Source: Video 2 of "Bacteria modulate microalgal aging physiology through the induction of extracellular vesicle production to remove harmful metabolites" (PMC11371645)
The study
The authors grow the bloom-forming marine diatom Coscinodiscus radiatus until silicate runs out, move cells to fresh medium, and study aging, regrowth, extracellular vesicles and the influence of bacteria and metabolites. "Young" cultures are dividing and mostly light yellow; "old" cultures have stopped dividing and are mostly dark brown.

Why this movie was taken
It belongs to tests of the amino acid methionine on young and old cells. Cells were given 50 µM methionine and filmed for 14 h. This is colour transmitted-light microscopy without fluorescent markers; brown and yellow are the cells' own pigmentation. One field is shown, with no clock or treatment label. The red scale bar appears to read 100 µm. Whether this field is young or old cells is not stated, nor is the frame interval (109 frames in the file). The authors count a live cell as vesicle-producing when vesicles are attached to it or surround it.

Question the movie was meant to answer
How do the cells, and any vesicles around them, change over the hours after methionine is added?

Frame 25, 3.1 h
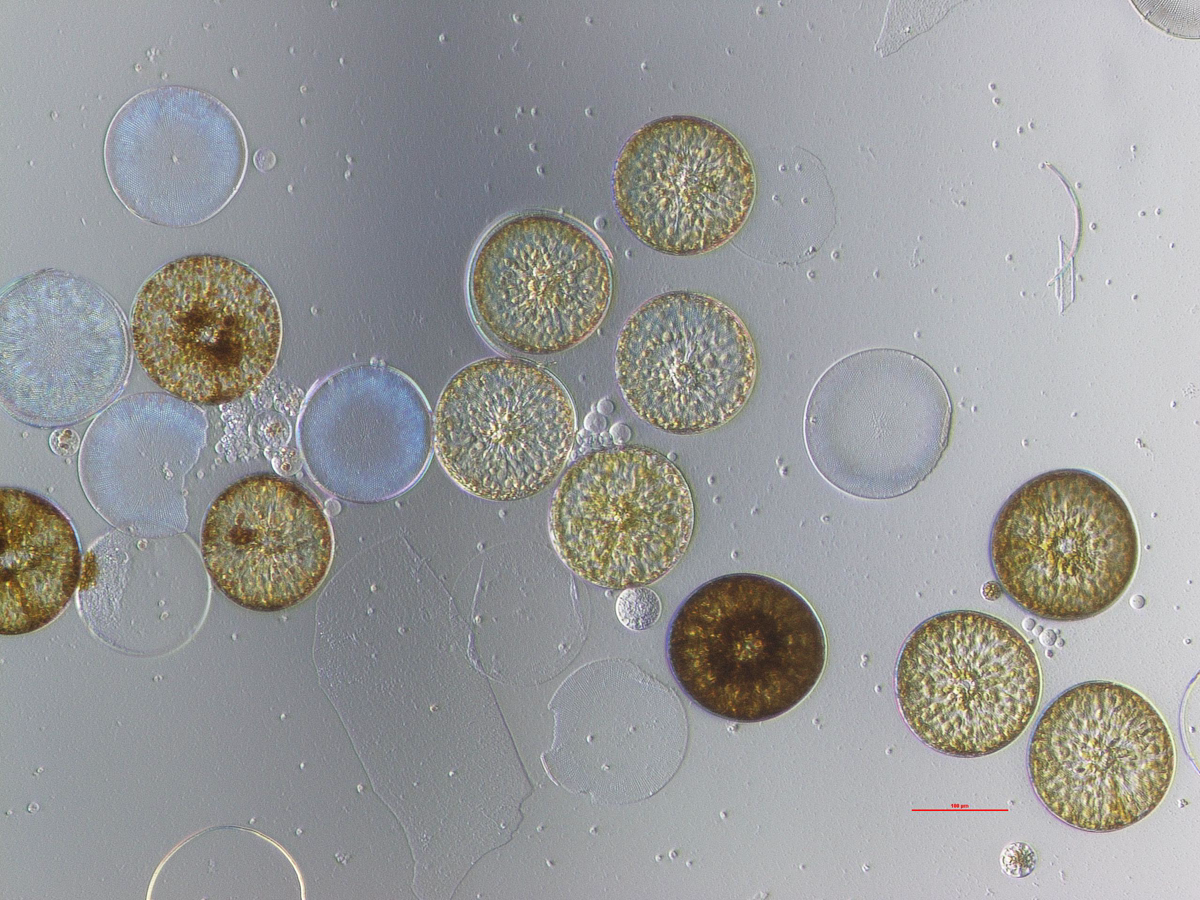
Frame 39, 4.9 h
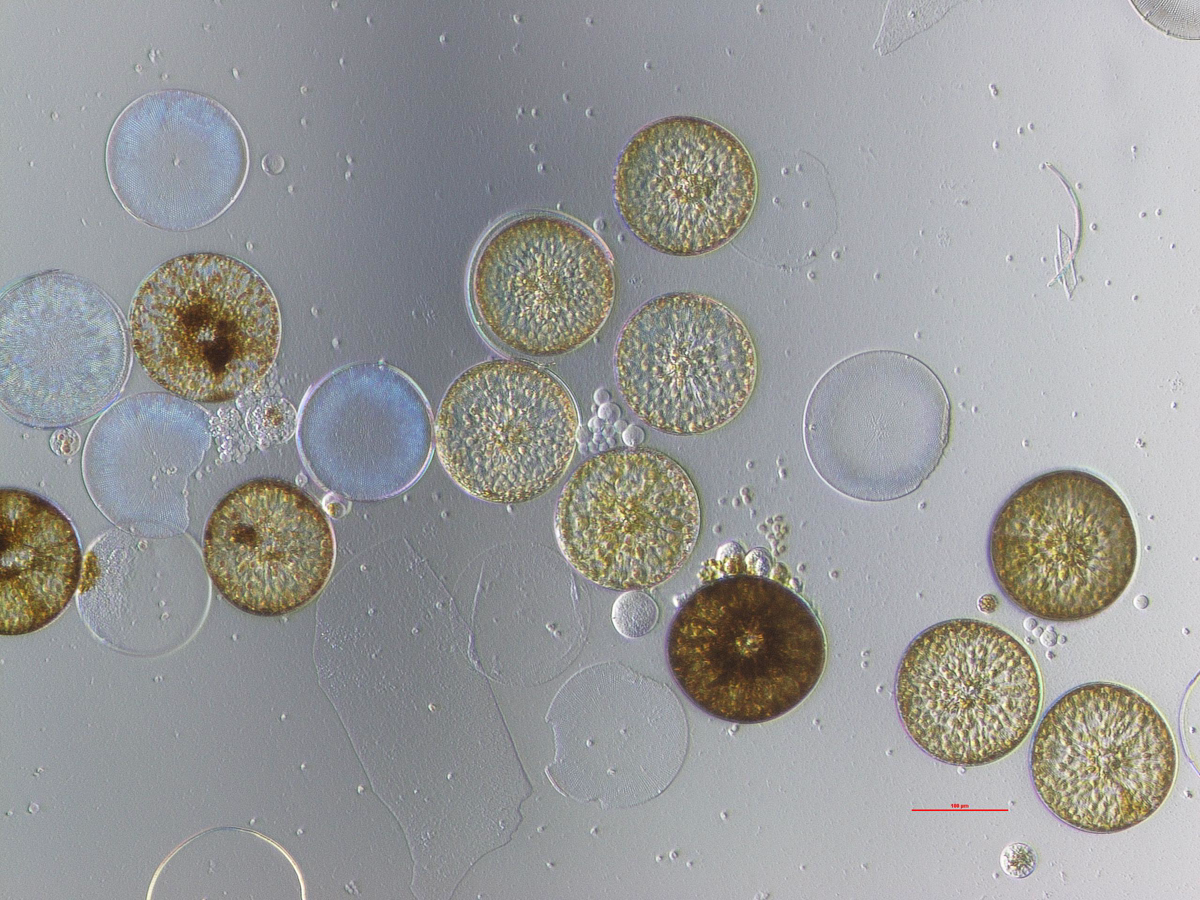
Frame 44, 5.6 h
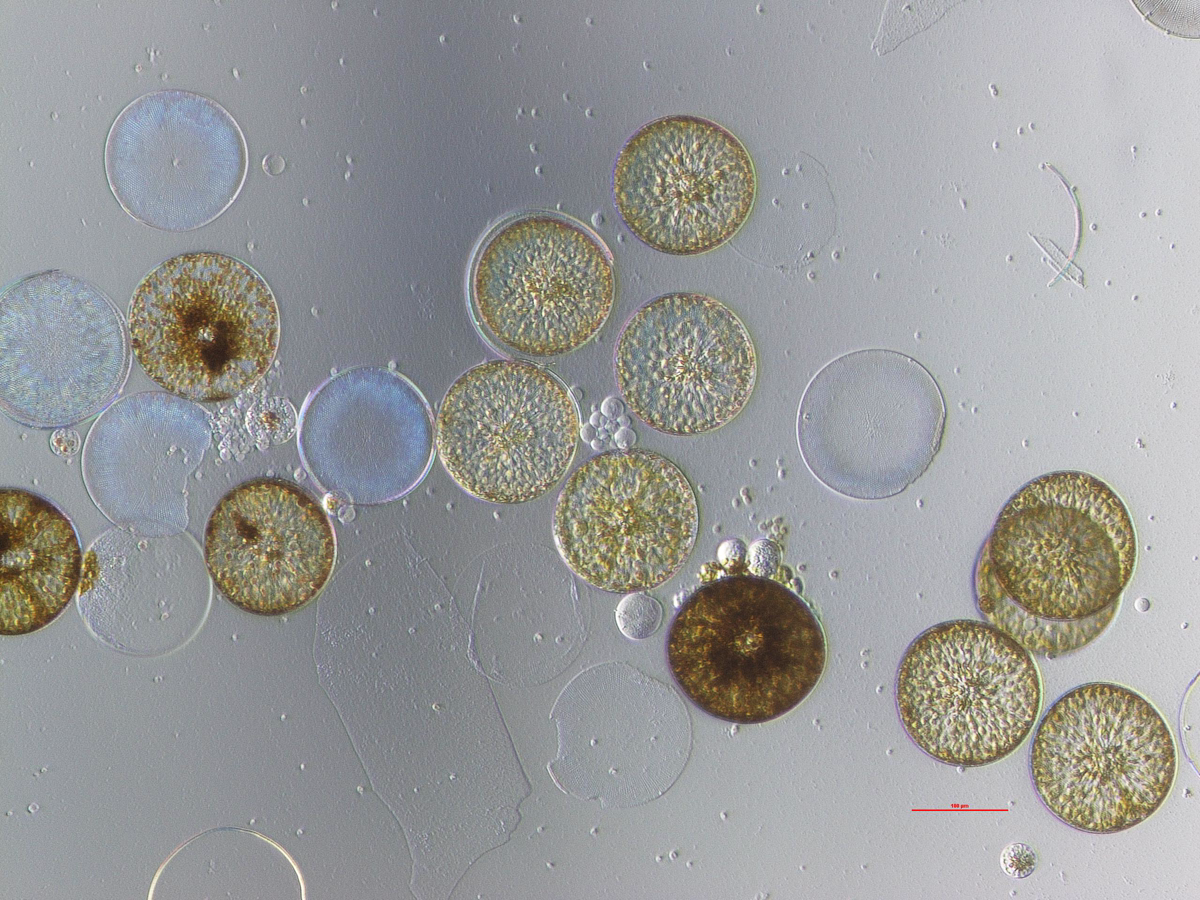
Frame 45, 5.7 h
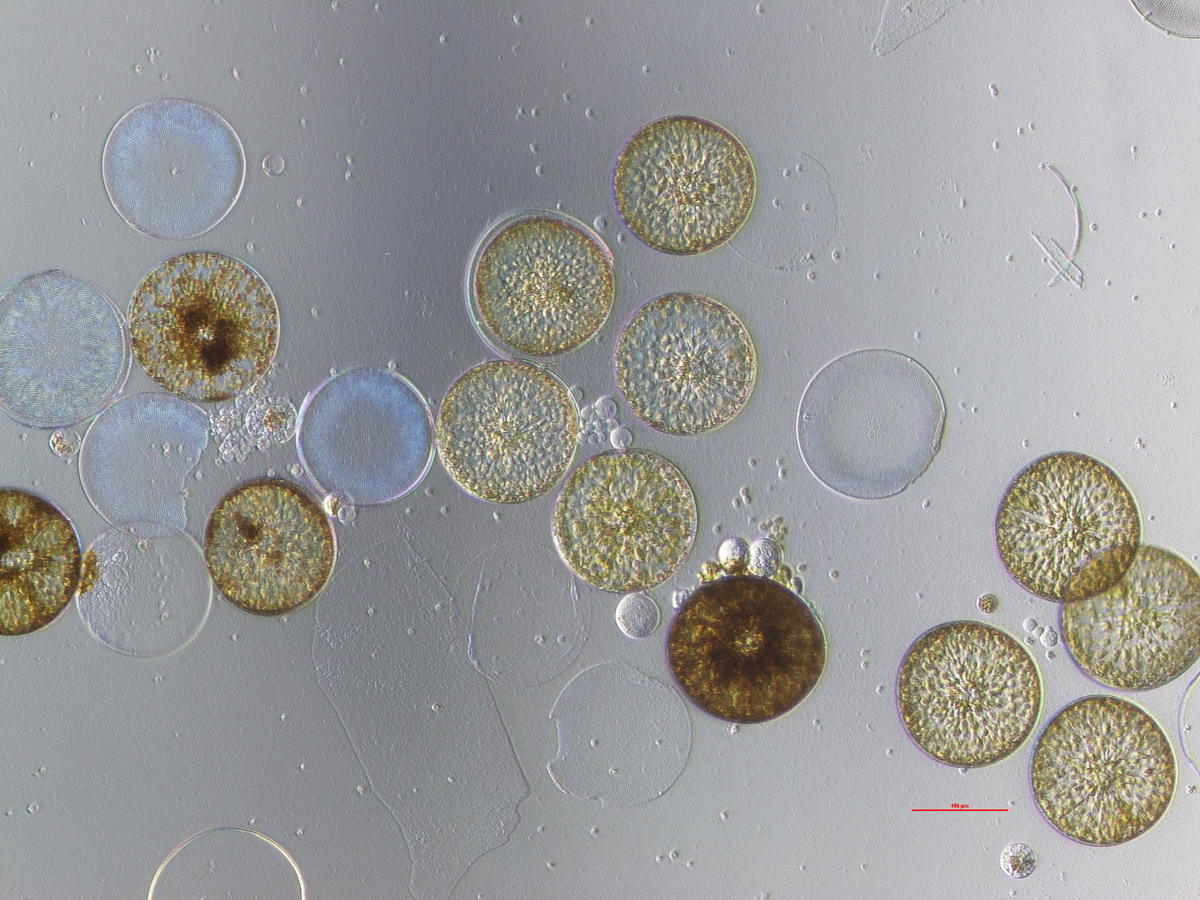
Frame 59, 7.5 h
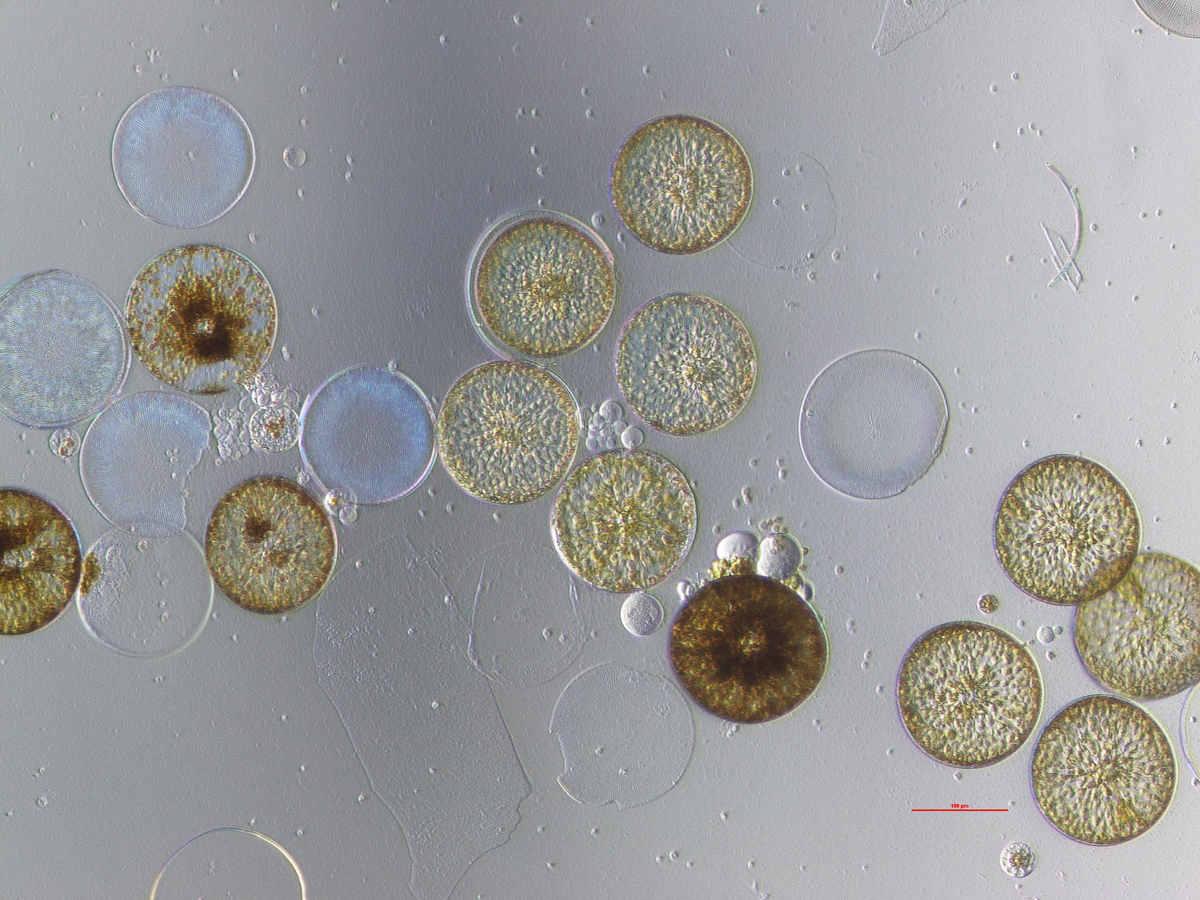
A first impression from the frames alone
A sudden burst is followed by hours of growth of two blebs while the parent cell stays full. Seen: the rim is clean at 3.6 h. By 3.8 h a clear bleb, brown bodies and scattered fragments crowd one side, and two large blebs then grow, fastest until about 7.5 h, before levelling off. They sit on brown material against the rim. Inference: they may remain connected to the cell and be filled by turgor, or they may be sealed and swelling osmotically. The isolated vesicle beside the pale cell does not grow, which argues against a change in the whole medium. A live cell that inflates vesicles after expelling plastid-bearing cytoplasm would differ from simple lysis.

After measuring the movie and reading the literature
One diatom ejects blebs that swell for hours
Within one 8-minute frame step a single dark, aged diatom cell pushes out plastid-like material on one side, and the two large clear blebs there grow several-fold in volume over the next ten hours while the cell stays full and dark, though whether it is alive and what drives the growth were not tested.

Untested first: no dye, continuity or osmotic test exists for these movies, so survival, connection and cause are open. This is one eruption in one cell.

The event is real. The very dark cell has a clean upper rim in frame 29; one frame later, about eight minutes, one side carries a clear bleb, yellow-brown plastid-like clumps and scattered small bodies. Exposure does not jump and no frames repeat. Both large blebs (2 of 2) then enlarge from about 30 to about 52 px, several-fold in volume. The steepest phase is roughly frames 44-58; growth then slows but does not stop, so 'levelling off' is too strong. Early fits are noisy, and I rely there on grid readings.

The parent remains full. Its area is unchanged across the burst and its red optical density falls from 0.395 to 0.380, reaching 0.352 by the end. That excludes wholesale emptying, not death; pigment gathers centrally late. Against a general rule, a second brown cell, beside which colourless vesicles appear abruptly, ends with collapsed pigment. So 1 of 2 such cells stays full.

What inflates the blebs? A clear dome rises off a plastid-like clump in frames 36-40, and pigment later lies at the base of both blebs. I infer extruded cytoplasm sealing into droplets that take up water. A continuing connection remains possible because the base is hidden. The first reader's control vesicle shows no net growth, but it was already large at frame 1, so age is confounded with detachment; it argues only against a change in the whole medium. Coalescence may contribute: an off-cell vesicle goes from about 42 to 48 px as its 28 px neighbour disappears, then stays flat. This is read by eye.

Methionine seems not to be required. In Supplementary Video 1, where none is stated, 3 of 3 large vesicles measured grow, for example from 9.6 to 17 px radius over 15 h. They were selected for visible growth, and many small vesicles there do not obviously grow.

The source paper already reports EV production by old cells, cites this movie for it, and shows the same end state in Fig. 2e. It reports seven-day survival of producers that did not rejuvenate and death-like forms at 200 uM methionine. I did not find the eruptive onset, enlargement or fusion in the passages read. It is the only paper I opened; title and abstract searches found no closer live record.

Verdict: observation confirmed with one correction; interpretation partly supported. What is left as new is kinetic detail of an already reported process.

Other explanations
(1) Blebs still open to the parent and inflated by it, ~20%. For: both blebs stay seated at the rim, and the growing vesicles measured in Video 1 touch cells, while the two off-rim vesicles above do not swell. Against: pigment lies within the bleb base, with no visible stalk. Parent size is no test, because bleb volume is small beside the cell. The first reader's control does not decide it: it was already ~43 px wide at frame 1, so age is confounded with detachment. 
(2) Growth purely by fusion of small vesicles, ~10%. For: apparent fusions at frames 26-33 and around 60-66. Against: the focal blebs grow fairly smoothly after frame 56 without visible loss of comparable donors. 
(3) Early lysis or death-like breakdown, ~10%. For: 200 uM methionine gives death-like forms with EVs (Supp. Fig. 2); old-cell density falls by day 8 at 50 uM (Fig. 4c); pigment gathers centrally here late; and a second brown cell at upper left, beside which a mass of colourless vesicles appears around frames 17-25, has collapsed pigment by the end (movie sheets). So of 2 cells with abrupt nearby vesicle release, only 1 stays full; the second link is by proximity. Against: the focal cell stays full for 10 h. 
(4) Focus, drift or exposure artefact, <2%.

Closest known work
PMC11371645 (source paper; the only paper opened): same organism, phenomenon, movie and Fig. 2e end state. Left as new: only the abrupt onset (1 cell) and the hours-long enlargement of individual vesicles (2 blebs here, 3 selected vesicles in Video 1), plus one clear apparent fusion. PMC5082891 (not opened; search opening only): osmotic effects, blebs and 'cell-vesicles' in nystatin-treated mammalian cells; a lead on mechanism. PMC10753850 (not opened): blebs and extracellular vesicles in cancer. PMC12653812 (not opened): oxylipin release in silicon-limited diatoms; chemistry only. Searches on Coscinodiscus vesicles and diatom bleb or plastid extrusion gave no other live record.

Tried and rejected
Automated circle tracking backwards from frame 109 lost the blebs before about frame 53 and the control vesicle before frame 20. Seeded fits and grid readings were used instead; criteria still disagree by 2-4 px in places. Splice, duplicate-frame and exposure explanations were rejected. 'The isolated vesicle does not grow' was rejected as a test of connection because age is confounded. A requirement for methionine was not supported, as growth recurs in Video 1, where none is stated. Integrated blue absorbance of the parent was uninformative (nearly black cell).

